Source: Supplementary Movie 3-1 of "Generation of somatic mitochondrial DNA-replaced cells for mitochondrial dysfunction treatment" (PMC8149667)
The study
The authors lower the mitochondrial DNA of cultured human fibroblasts with a mitochondria-targeted endonuclease (XbaIR), then incubate the cells with mitochondria isolated from other cells, and test what becomes of the added mitochondria and their DNA.

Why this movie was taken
To follow normal human dermal fibroblasts with reduced mitochondrial DNA, called ρ(-) cells, from the start of incubation with isolated mitochondria; naïve and mock-transfected fibroblasts were filmed for comparison. Red is DsRed2 marking the added mitochondria; the cells themselves are seen in phase images. One field, one image every 30 min, clock running from 0 to 143 h. Scale bar 250 µm. The printed labels are turned sideways; the printed percentage is probably the software's confluency (cell-covered area).

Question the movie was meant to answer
Where do the added red mitochondria go relative to the cells, does the red signal change over time, and how do the cells behave?

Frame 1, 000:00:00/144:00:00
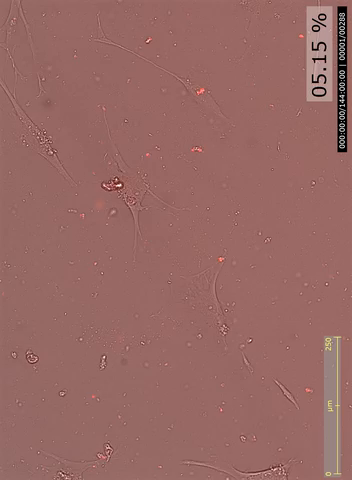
These human dermal fibroblasts have been partly stripped of mitochondrial DNA, so their respiratory chains, some subunits of which that DNA encodes, are probably weakened and the cells more dependent on glycolysis. Fibroblasts normally spread on the dish through focal adhesions, crawl, and take in particles and fluid by endocytosis and macropinocytosis. The experiment asks whether they capture mitochondria isolated from other cells and what becomes of them. If DsRed2 is made from a nuclear transgene in the donor cells, recipients cannot renew it, so the signal follows a finite delivered stock; because DsRed2 is stable and resists lysosomal breakdown, it cannot by itself prove that a mitochondrion still works.

At time zero the cells are sparse (5.15%, probably confluency) but attached: most are long or branched with thin processes, and two are small spindles. Several carry refractile granules clustered around the cell body, probably vesicles or lysosomes, a sign of stress or of heavy uptake and autophagy. DsRed2-marked mitochondria lie mostly as scattered clumps on bare substrate, presumably aggregated after isolation. A few coincide with cells, such as the clump over the upper elongated cell and one at a process tip, but overlap cannot distinguish surface attachment from internalization. Uptake is therefore not yet shown.

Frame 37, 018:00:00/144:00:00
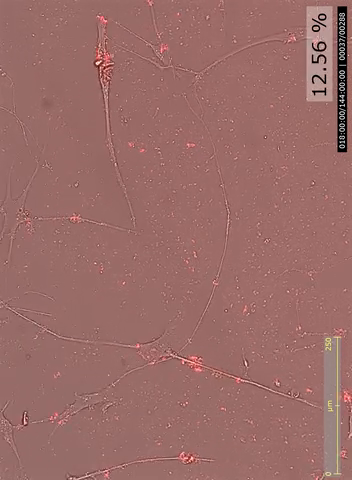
The ρ(-) fibroblasts are now gathering DsRed2-marked mitochondria as they crawl. The upper cell travelled roughly 400 µm in about 9 h with its clump staying on the cell body, while clumps on bare substrate barely moved. This shows stable attachment or uptake, with endocytosis or macropinocytosis the probable route, though the frames cannot prove internalization. By 18 h several cells carry larger, multi-grain clusters around their bodies, probably added up from material met along their paths. Fine speckles also multiply on the dish, as expected if the mitochondria are still settling from suspension, so the supply is growing too.

The cells are clearly motile despite reduced mtDNA, so they have enough ATP, perhaps glycolytic, to drive actin and myosin. Their hair-thin tails persist for hours, suggesting slow release of rear adhesions. The printed percentage rises to 11.89% by 9 h, then nearly levels off. Spreading, arriving cells and perhaps counted particles could explain this; no division is evident.

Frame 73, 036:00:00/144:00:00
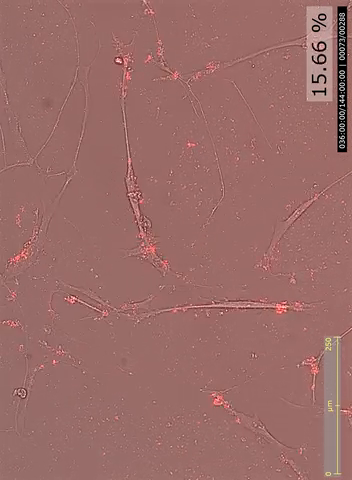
The ρ(-) fibroblasts are now clearing the dish around them: ground they have crossed, especially beneath the central cell, carries fewer fine speckles, while DsRed2 is concentrated on the cells. An upper clump that no cell swept over stays in place, so collection depends on contact with moving cells, though speckles may also detach.

Where the cargo rides complicates the uptake story. The loaded upper-left cell, a different one from the cell that carried its clump 400 µm, reversed direction from about 24 h, and by 28:30 its body had moved away while part of its cluster stayed at the new rear beside a round refractile body. The lower cell towed a cluster on its tail for hours. So stable attachment to the cell body is not general: probably many aggregates are still surface-bound, caught in retracting tails or carried rearward by cortical actin flow, while others may be internalized.

Motility remains vigorous, and I see no clear division or overall loss of DsRed2. The percentage rises only from 12.56% to 15.66%, which spreading or arriving cells could explain.

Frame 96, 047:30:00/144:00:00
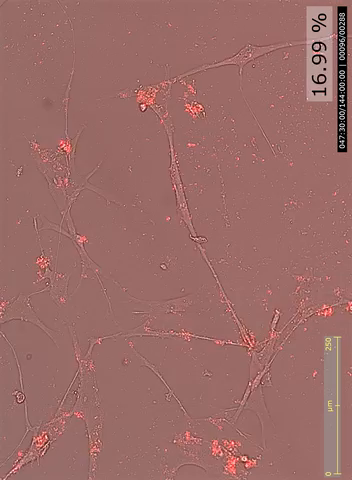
The ρ(-) fibroblasts are now linking end to end, and DsRed2-marked mitochondria are piling up where their processes meet. By about 40 h the central cell's lower tip had reached the horizontal cell, and other processes then converged there. Its grains, earlier spread along the front, packed into a cluster that stayed at this hub. A similar pile formed at its upper end, where it meets the upper-right cell. That cell's body carries little DsRed2, so cargo is unevenly shared and often far from the cell body.

The marked area in the field roughly doubles over this interval, and much of the gain is traffic: a large loaded mass comes in over the lower edge from about 39 to 41 h, and loaded cells arrive at the left after 44 h.

One thin process at the upper junction disappeared by 47.5 h, leaving a rounded clump that looks detached from cells. This strengthens the idea that many aggregates are surface-bound, probably swept into piles by membrane and cortical actin flow and sometimes shed; others may still be internalized.

Clumps show no obvious fading. The percentage peaks near 18.8% at 42.5 h and returns to 16.99%, more consistent with cell movement and shape change than proliferation; no division is evident.

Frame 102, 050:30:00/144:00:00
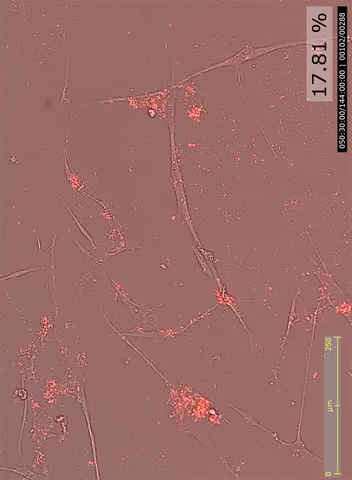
The ρ(-) fibroblasts are breaking the lower hub apart, so the end-to-end links I described were temporary contacts, not a lasting network. Up to about 49 h the cells there stayed bridged; by 49.5 h they had separated, and one right-hand cell then stretched into a long thin strand as it pulled away. This is probably contact inhibition of locomotion, with actomyosin contraction breaking weak cell-cell adhesions.

Each cell leaves with its own DsRed2-marked mitochondria. The main hub cluster stays on the central cell's lower process and moves about 90 µm with it, while a smaller cluster follows the right-hand cell. The cargo is therefore cell-bound, though still not shown to be inside, and no exchange between cells is evident.

Below the hub, separate clumps draw together into one mass, probably pulled in by a contracting cell. The shed upper clump barely moves. DsRed2 shows no clear loss, and the percentage only fluctuates around 17–18%.

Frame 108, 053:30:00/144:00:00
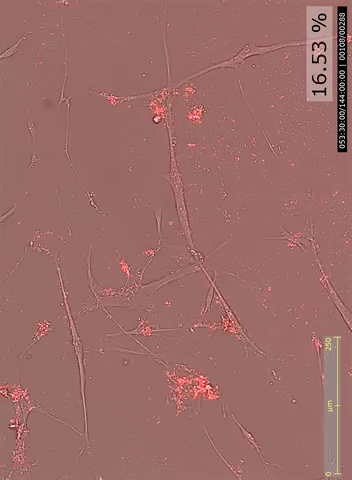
The ρ(-) fibroblasts keep crawling, and they carry some DsRed2-marked mitochondria with them but leave others behind. The left-hand cell advances about 180 µm in 3 h toward the central cell, with a compact cluster riding at its rear. At about 52.5 h its rear separates from a long thin trail that ends in a refractile, nearly DsRed2-free remnant. Probably the tail snapped under actomyosin tension while its adhesions held, and the cargo stayed on the cell side. The same cell spreads a broad lamella that reaches the central cell by about 52 h, so contacts re-form soon after the hub breaks.

A small spindle near the hub seems to do the opposite: it carries grains at 52–52.5 h, then lies against the central cell while similar grains remain on the dish. This favours weak surface attachment for at least some cargo. The upper junction's cluster also splits, one part moving toward the process tip.

DsRed2 is rearranged rather than clearly lost. The percentage dips to 16.53%, probably from cell narrowing and movement; no division is visible.

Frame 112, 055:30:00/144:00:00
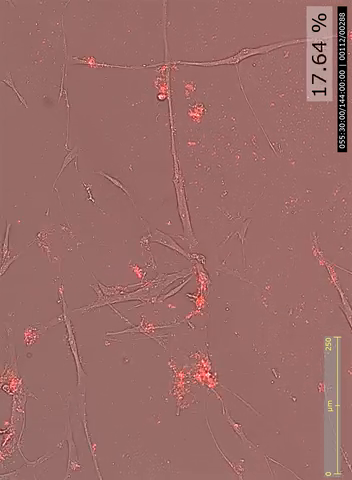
The ρ(-) fibroblasts are reeling in their processes, and DsRed2-marked mitochondria ride along with them. The central cell's lower process holds its reach until 55 h, then retracts within 30 min. Its large cluster is drawn roughly 70 µm toward the hub and strung along the shortened process. So slow pulling followed by sudden recoil suggests that distal adhesions gave way under actomyosin tension, and that the cargo is anchored to this cell more firmly than the dish holds it. This does not show that it is internalized.

At the upper junction, a process straightens and moves its tip cluster about 80 µm. The pile with the refractile body shifts too, while the neighbouring shed clumps stay put. The large lower mass instead tears in two, one part displaced and the other left behind, as expected if an attached cell pulls on a loose aggregate.

The small spindle probably passes the central cell and moves on with little DsRed2. I see no general fading or division; the percentage fluctuates between 16.53% and 18.36%.

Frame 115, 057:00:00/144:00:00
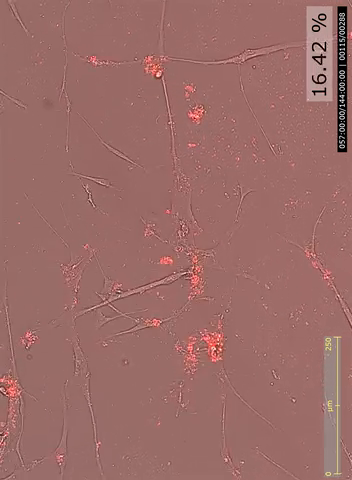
The ρ(-) fibroblasts are still hauling DsRed2-marked mitochondria inward and packing them together, so the recoil I described at 55 h is now followed by steadier traction. The central cell's lower process keeps shortening and draws its grain column some 40 µm toward the hub. At the upper junction, the pile with the refractile body moves a similar distance and compacts onto the crossing, while the nearby shed clumps stay still.

A compact cluster left of the hub also travels about 55 µm toward it, probably pulled by a process too thin to resolve. The left part of the lower mass, which I described as left behind, now follows its partner and sheds sparse grains. This suggests uneven cohesion within the aggregate, and surface handling rather than proven uptake.

Left of the hub, a broad cell group resolves into one thick spindle and separate neighbours. This narrowing probably helps explain the percentage falling to 16.42%. DsRed2 shows no clear loss. A round, grain-bearing cell lies at the left edge at 56:30 and is gone from that spot by 57:00; mitosis, retraction or passage out of view would all fit.

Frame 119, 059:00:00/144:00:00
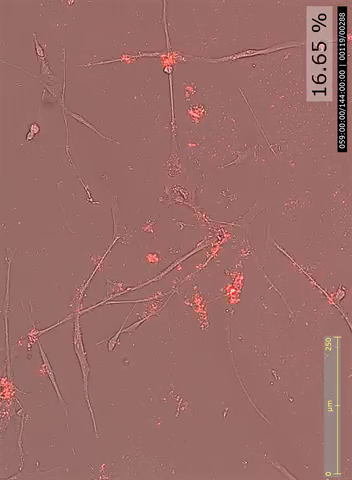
The ρ(-) fibroblasts are re-tensioning the hub, and the DsRed2-marked mitochondria follow. The lower masses jump about 70 µm toward it within 30 min, then creep on, still joined by a fine strand. A cell at their far side vanishes from its site in the same interval, so its tail probably let go. In contrast, the compact cluster left of the hub springs back about 25 µm, so the inward hauling I described was partly reversible elastic pulling, not steady collection.

The central cell's body draws back while its lower process thins, and the thick spindle lengthens in contact with it. The hub column swings with this contact, its grains strung between the cells. Again this does not separate surface attachment from uptake or transfer.

At the upper junction, the tip cluster travels about 60 µm inward, while the shed clumps stay still. At upper left, a paired refractile body appears at 59 h, possibly a dividing or a rounded, retracting cell; one frame cannot decide. DsRed2 shows no clear loss.

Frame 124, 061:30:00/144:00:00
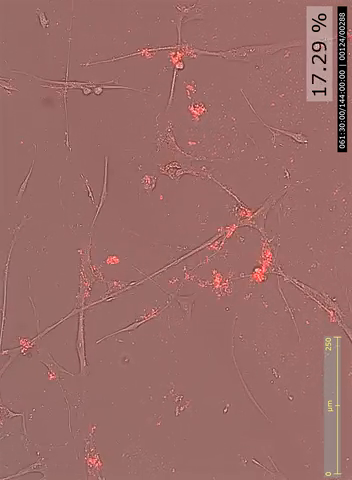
The ρ(-) fibroblasts are probably dividing as well as crawling. The paired refractile body at upper left flattened by 59:30 into spread, lamellar cell material, which suits daughters re-spreading after mitosis better than a dying cell. A second rounded pair appears nearby at 61:30. Neither mother's rounding was caught, so retraction and re-spreading remain possible. Re-spreading would help explain the percentage's rise to 18.05% before it fell to 17.29%.

DsRed2-marked mitochondria are being redistributed among competing cells. The left-hand cell's foot touches the compact cluster at 60:00, and the cluster jumps about 40 µm toward that cell within 30 min. Its earlier spring-back may therefore have been the start of this pull, not elastic recoil. At the hub, the larger lower mass moves about 60 µm and lines up along an arc between the hub and the right-hand cell, probably hauled by actomyosin tension. The process below the upper junction shortens, breaking its link with the central cell.

The pile at the lower-left edge leaves view while a loaded cell enters below, so local DsRed2 changes partly reflect traffic. Uptake is still unproven.

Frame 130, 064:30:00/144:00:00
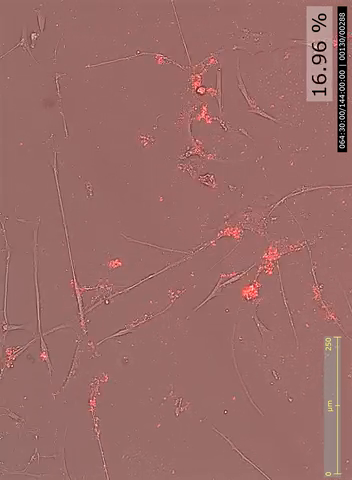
The ρ(-) fibroblasts are now very probably dividing, since this interval catches the mother rounding I lacked. At upper left a spindle seen at 63:00 is round by 63:30, compact and refractile at 64:00, and replaced by two small cells at 64:30. A nearly DsRed2-free spindle at upper right rounds at 62:30, stays compact at 63:00, then re-spreads. A small spindle below the hub is round at 63:30, and two touching cells lie there by 64:00. The earlier pair at upper left flattens and elongates. Mitotic rounding, with adhesion release and cortical tension, fits this better than death. The partly depleted cells therefore probably still support a cell cycle. The percentage, 16.96%, misses this because confluency follows area, not cell number.

Contractile forces are also remodelling the DsRed2-marked deposits. At about 63:30 the two lower masses come together, and the cargo then re-sorts into two piles. After 63:30 the upper junction comes apart, and its refractile-body pile shifts about 40 to 50 µm. The clump I called shed now stretches, so cells can re-engage it. The lower-left cell carries its cargo about 120 µm upward. None of this proves uptake.

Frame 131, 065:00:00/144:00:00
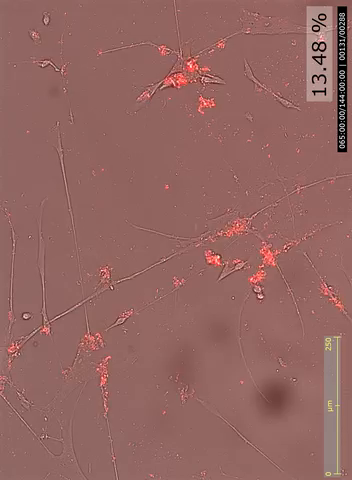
The ρ(-) culture has probably just been handled, most likely for a medium change. Fixed landmarks shift together by about 25 µm, blurred out-of-focus bodies appear, background brightness steps down, and loosely held material disappears, all within 30 min. The study's naïve and mock films, identified by file order, show a comparable step at about 69 h, which supports a routine handling step. The small loaded body below and left of the upper junction and the compact cluster left of the hub are gone from their sites, as is refractile debris below the junction. A compact clump absent 30 min earlier now lies beside the hub spindle, so some loosened cargo probably resettled. Clusters on cells mostly persist, so they are held more firmly, though tight surface binding would also survive a wash.

Several cells shorten, including the spindle left of the hub, as cooling or shear could cause; the two small upper-left cells were already compact at 64:30. Part of the loaded material below the upper junction now probably lies at the junction itself. Debris loss plus retraction probably explains the percentage's fall to 13.48%.

Below the hub, a small spread cell is replaced by a refractile pair beside the lower mass. This is not the cell that was paired at 64:00, which persists as a spindle nearby; either mitosis or handling could round it. The local DsRed2 loss looks like displacement, not degradation.

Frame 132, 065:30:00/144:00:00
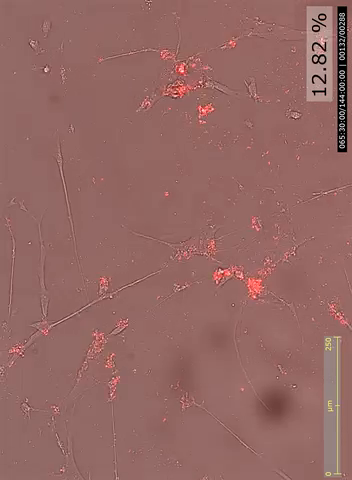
The ρ(-) fibroblasts are still contracting 30 min after the probable handling, now across the whole field. The long central cell's connections break on both sides of the hub, leaving a stretched arm below and a thin arm at upper right. Between them, the hub material recoils about 45 µm and spreads among fine retraction-fibre-like strands. This suggests tension outlasted weakened adhesions or cell-cell contacts, so what I called one cell may be several joined end to end.

DsRed2-marked mitochondria follow the contraction: two lower masses fuse into one compact block, and the neighbouring cluster closes on the small spindle. At the upper junction the main piles hardly move once the field's shift is allowed for.

An upper-left cell rounds, and the upper-right spindle gives way to two short bodies; handling stress explains this as well as mitosis does. The refractile pair is no longer visible, perhaps covered or flattened, so its division stays unconfirmed. The percentage falls to 12.82%, consistent with retraction.

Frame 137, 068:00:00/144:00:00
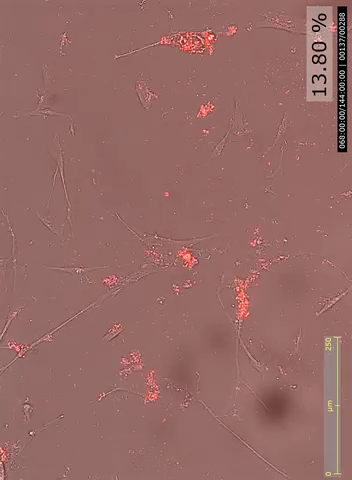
The ρ(-) fibroblasts are recovering from the probable handling. Short, rounded bodies at upper left and upper right become branched or spindle-shaped within 2.5 h, so most of that rounding was reversible retraction, presumably followed by renewed actin protrusion and adhesion. The percentage rises only to 13.80%.

At the upper junction, the scattered DsRed2-marked piles draw together around the refractile body by 67:00, then lengthen by 68:00 into one heavily loaded, tailed cell outline. What I called separate piles was therefore probably cargo on one contracted cell and its processes. Grains now overlap nearly the whole body, making uptake more plausible but not proven; the neighbouring shed clump stays still.

At the hub, the cluster beside the lower block, not part of the block itself, parts from the small spindle after 66:30 and travels about 70 µm back along the long cell. This again suggests weak binding to the spindle, which has left its site by 68:00. The block meanwhile stretches into a column along a forked process, probably under actomyosin tension. DsRed2 is re-sorted, without clear fading.

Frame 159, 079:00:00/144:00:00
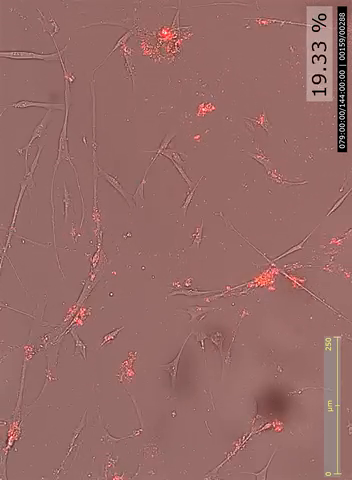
The ρ(-) culture has recovered and is expanding, and one cell now divides almost step by step. A spread cell carrying a DsRed2 grain at 77:00 is round at 77:30, a touching pair at 78:00 and two spread cells at 78:30, with the grain lying on only one of them. A loaded cell can therefore probably divide and pass its cargo on unequally. Other candidates are a refractile round cell below the hub at 71:30 and pairs at 75:30 and 78:30. The percentage climbs past its pre-handling peak to 19.33%, and many more slender cells occupy the left side; migration and spreading also add area.

DsRed2-marked mitochondria move in bursts. The lower block stays almost parked until about 75:30, then shifts roughly 70 µm by 77:00 to a crossing with the right-hand cells. The hub cluster travels some 200 µm to the lower left, mostly after 73:30, while cell-free clumps stay put. The grains below the hub string along a process, then repack, probably through its extension and retraction.

The upper loaded cell's cargo separates into two masses, then surrounds a compact body by 79 h. That close association favours uptake without proving it. DsRed2 in the field peaks around 71 to 75 h, and no general fading is evident.

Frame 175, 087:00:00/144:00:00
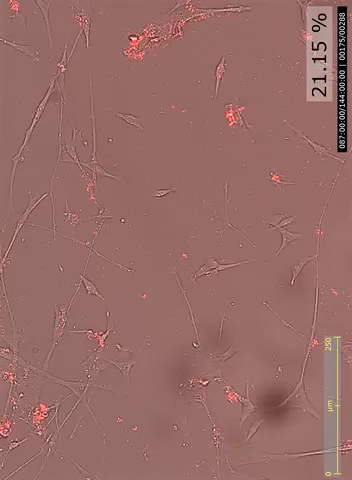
The ρ(-) fibroblasts keep dividing. To the right of the field's centre, an almost DsRed2-free ovoid cell at 85:30 is followed by two small spindles at 86:00; by 86:30 a touching round pair lies close by beside one spindle, and by 87:00 mirror-like, spread cells occupy that spot. Pairing and re-spreading within 30 min fits mitosis best, though I cannot tell which small cell was the mother. The percentage dips from near 20.9% at 80:00 to 17.6% at 83:00, then reaches 21.15%, so spreading and proliferation probably both contribute.

Cells also remobilize old deposits. The clump below the upper loaded cell lies still until 83:00, when a slender cell takes contact with the small clump beside it. The two merge by 84:30, and the large clump has moved about 60 µm by 85:30 and 95 µm by 86:00, before being drawn back toward the upper cargo. Contact can therefore recruit mitochondria left at one site for at least 15 h.

The heavily loaded lower mass stretches into a column and leaves the field by 84:30, so this DsRed2 is exported, not degraded. The upper cargo compacts, then elongates, probably with its carrier cell; internalization remains unproven.

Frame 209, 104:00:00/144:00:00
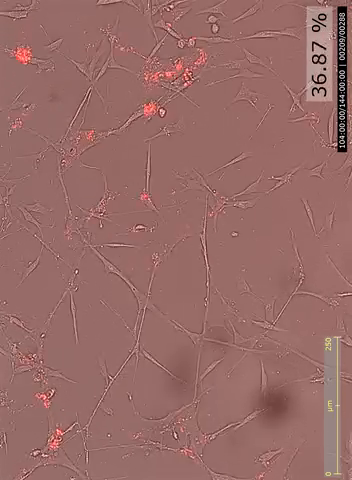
The ρ(-) culture is now expanding fast: the percentage rises from 21.15% to 37.83% by 101 h, then settles at 36.87%. Slender cells fill formerly bare dish, and round, refractile single or paired bodies turn up at new sites, including two pairs near the upper cargo at 104 h. Mitosis is the best explanation, with arrival and spreading contributing, so reduced mtDNA has not stopped proliferation. Most of the added cells carry little DsRed2, suggesting that growth now dilutes a finite stock.

The upper cargo is dispersing. By 92:30 the neighbouring clump has probably been pulled about 95 µm to it; the mass then stretches, separates, and by 104 h one part lies strung along a spindle-shaped cell. Its refractile body sits beside the grains, which weakens my 79 h hint of uptake and my single-cell reading. Other loaded material enters from above, so the local increase there reflects traffic. Internalization remains unproven.

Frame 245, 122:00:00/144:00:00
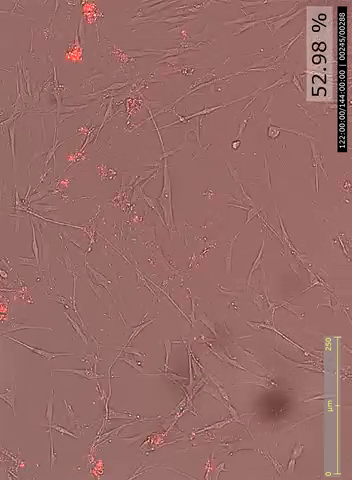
The ρ(-) culture is filling the dish, and the DsRed2-marked mitochondria are spreading into smaller, more numerous deposits. The percentage stalls near 36% at 107 h, then climbs at an accelerating rate to 52.98%, an area doubling time of roughly a day. Round and paired bodies keep appearing, including a teardrop pair at 113 h and a round pair at 119 h, both nearly DsRed2-free. Division therefore probably drives much of the growth, with spreading and arrivals adding area. In the crowded upper region the spindles now lie side by side, as fibroblasts do elsewhere when contact guides their direction.

The large upper mass compacts by 107 h, stretches into a column by 110 h and leaves the field after 113 h, so that loss is export. The clusters left behind loosen into dimmer grains by 122 h, while clumps near the upper edge stay bright, arguing against general bleaching. Moving cells probably tease them apart and share them out; partial degradation is possible, and internalization remains unproven.

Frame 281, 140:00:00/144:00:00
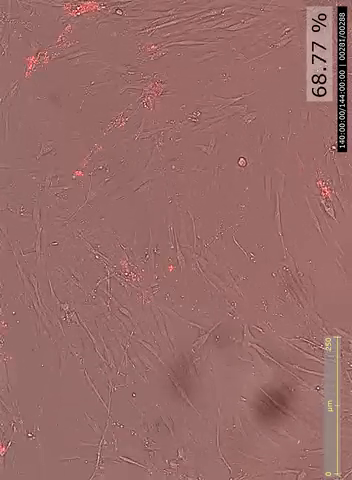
The ρ(-) fibroblasts are approaching a crowded monolayer. The percentage climbs steadily from 52.98% to 68.77%, but its doubling time lengthens to about two days. Overlap and less free dish could cause this without slower division. Several round bodies appear at new sites at 125 and 128 h, which suits continued mitosis. However, one refractile round cell at upper right stays near its site for all 18 h, too long for normal mitosis. It is probably arrested, dying or loosely attached, so roundness alone should not be counted as division. Neighbouring spindles increasingly lie parallel, probably through contact guidance.

DsRed2 in the field falls by about a third. Upper-left clumps compact by about 131 h, then stretch into a beaded chain by 137 h and separate piles by 140 h, probably pulled by thin processes. Another mass enters from the right by 128 h and ends beside a tapered cell, while loaded material leaves below, so traffic explains part of the change. The bright clumps near the upper edge, though still in view, also lose about 40% of their peak brightness after 126 h. Loosening, slight defocus, bleaching or slow degradation could each do this. Most cells carry little visible DsRed2, consistent with dilution of a finite stock; internalization remains unproven.

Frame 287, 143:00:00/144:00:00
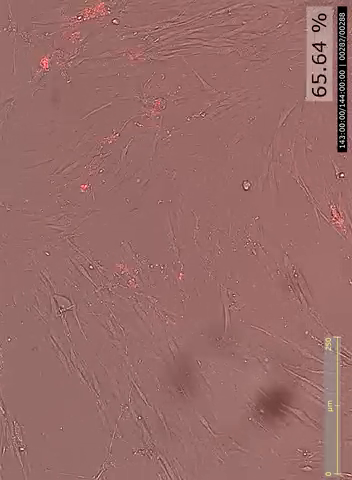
The ρ(-) fibroblasts are still dividing in a crowded, constantly shifting layer. Round, nearly DsRed2-free bodies arise at several new sites between 140:30 and 141:30, including a pair near the centre; most are gone within 30 to 60 min. One right of the beaded chain stays round through 142:00 and is replaced by a spread cell by 142:30. That tempo fits mitotic rounding, whereas the refractile cell at upper right stays round and drifts about 45 µm, supporting arrest, death or weak attachment. The percentage swings between 65.64% and 70.09%, too noisy to show cell loss or a growth plateau.

DsRed2-marked mitochondria are still being re-sorted. The chain thins into scattered grains by 141:30, then its end repacks into a compact clump, while the right-hand mass moves about 60 µm, probably hauled by its carrier. Signal thus remains visible at 143 h, in a few clusters and not throughout the population. This supports long persistence of the marker, but not uptake, function or mtDNA recovery.

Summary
The ρ(-) fibroblasts crawl over the dish, gather DsRed2-marked mitochondria by contact, and haul them by traction. At 0 h, sparse cells lie among scattered clumps. By 18–36 h, cells carry grain clusters and the ground they crossed holds fewer speckles. From 40 to 64:30, clusters pile up where processes meet, then move when tails or contacts let go, probably under actomyosin tension. Some cargo is left behind, so part of it is probably held only at the surface.

Around 65 h, probable handling removes loose clumps and cells retract; the percentage falls from 16.96% to 12.82% by 65:30. Shapes recover by 68 h. Cell cover then climbs, with a dip at 83 h, to 21.15% at 87 h and 52.98% at 122 h, an average doubling time of about 28 h, and fluctuates around 65–70% by 140–143 h. Rounding followed by two re-spread cells (64:30, 77:00–78:30) makes division the likely main cause. DsRed2 ends as a few clusters among mostly unmarked, increasingly parallel cells.

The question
The movie answers this partly. Location: added mitochondria go from bare dish (0 h) to clusters on or beside cells (53:30, 64:30, 79:00), but phase overlap cannot show whether they are inside. Elsewhere, isolated mitochondria enter co-incubated cells within hours, partly by macropinocytosis (PMC4190914), yet co-incubation did not give cells that stably keep donor mtDNA (PMC7864630). Signal: DsRed2 in the field rises through settling, collection and arriving cells to a peak near 71–75 h, then falls to about a quarter of it by 143 h. Traffic, dilution and dispersal explain much of this; the last clumps also dim after 126 h, so bleaching, defocus or slow degradation are not excluded. Behaviour: cells stay motile, contract, recover and very probably divide. In the naïve and mock films, identified by file order, DsRed2 also collects into clusters near cells, so gathering is not peculiar to ρ(-) cells. Their signal changes little from 88 to 143 h, while here it falls about threefold; density, dose and display differ, so the cause is open. Neither mitochondrial function nor mtDNA recovery is shown.

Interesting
1. Cell cover stays between 16 and 19% from about 38 to 64 h, drops to 13% at the probable medium change, then climbs about fivefold by 140 h. This could mean a response to fresh medium, overgrowth by less-depleted cells, or mtDNA recovery. The timing is clear, the cause unknown. Test: track lineages, measure mtDNA per cell, and vary medium changes and mitochondria independently.

2. Many cells that appear to divide carry almost no visible DsRed2, but one grain-bearing cell divides at 77:00–78:30 and its grain goes with one daughter. Heavy loading might slow the cycle, or most cells may simply have captured little. Confidence is low, because cargo hides cell outlines. Test: sort high- and low-DsRed2 cells, then compare EdU incorporation and division times.

3. Cells recruit a deposit that lay still for at least 15 h (83:00–86:00) and also shed cargo, so capture looks mechanical and reversible. I am fairly sure of the movement, unsure of its mechanism. Test: inhibit myosin II or macropinocytosis, use inert beads as controls, and separate surface from internal cargo by confocal imaging with a membrane label and trypsin washes.

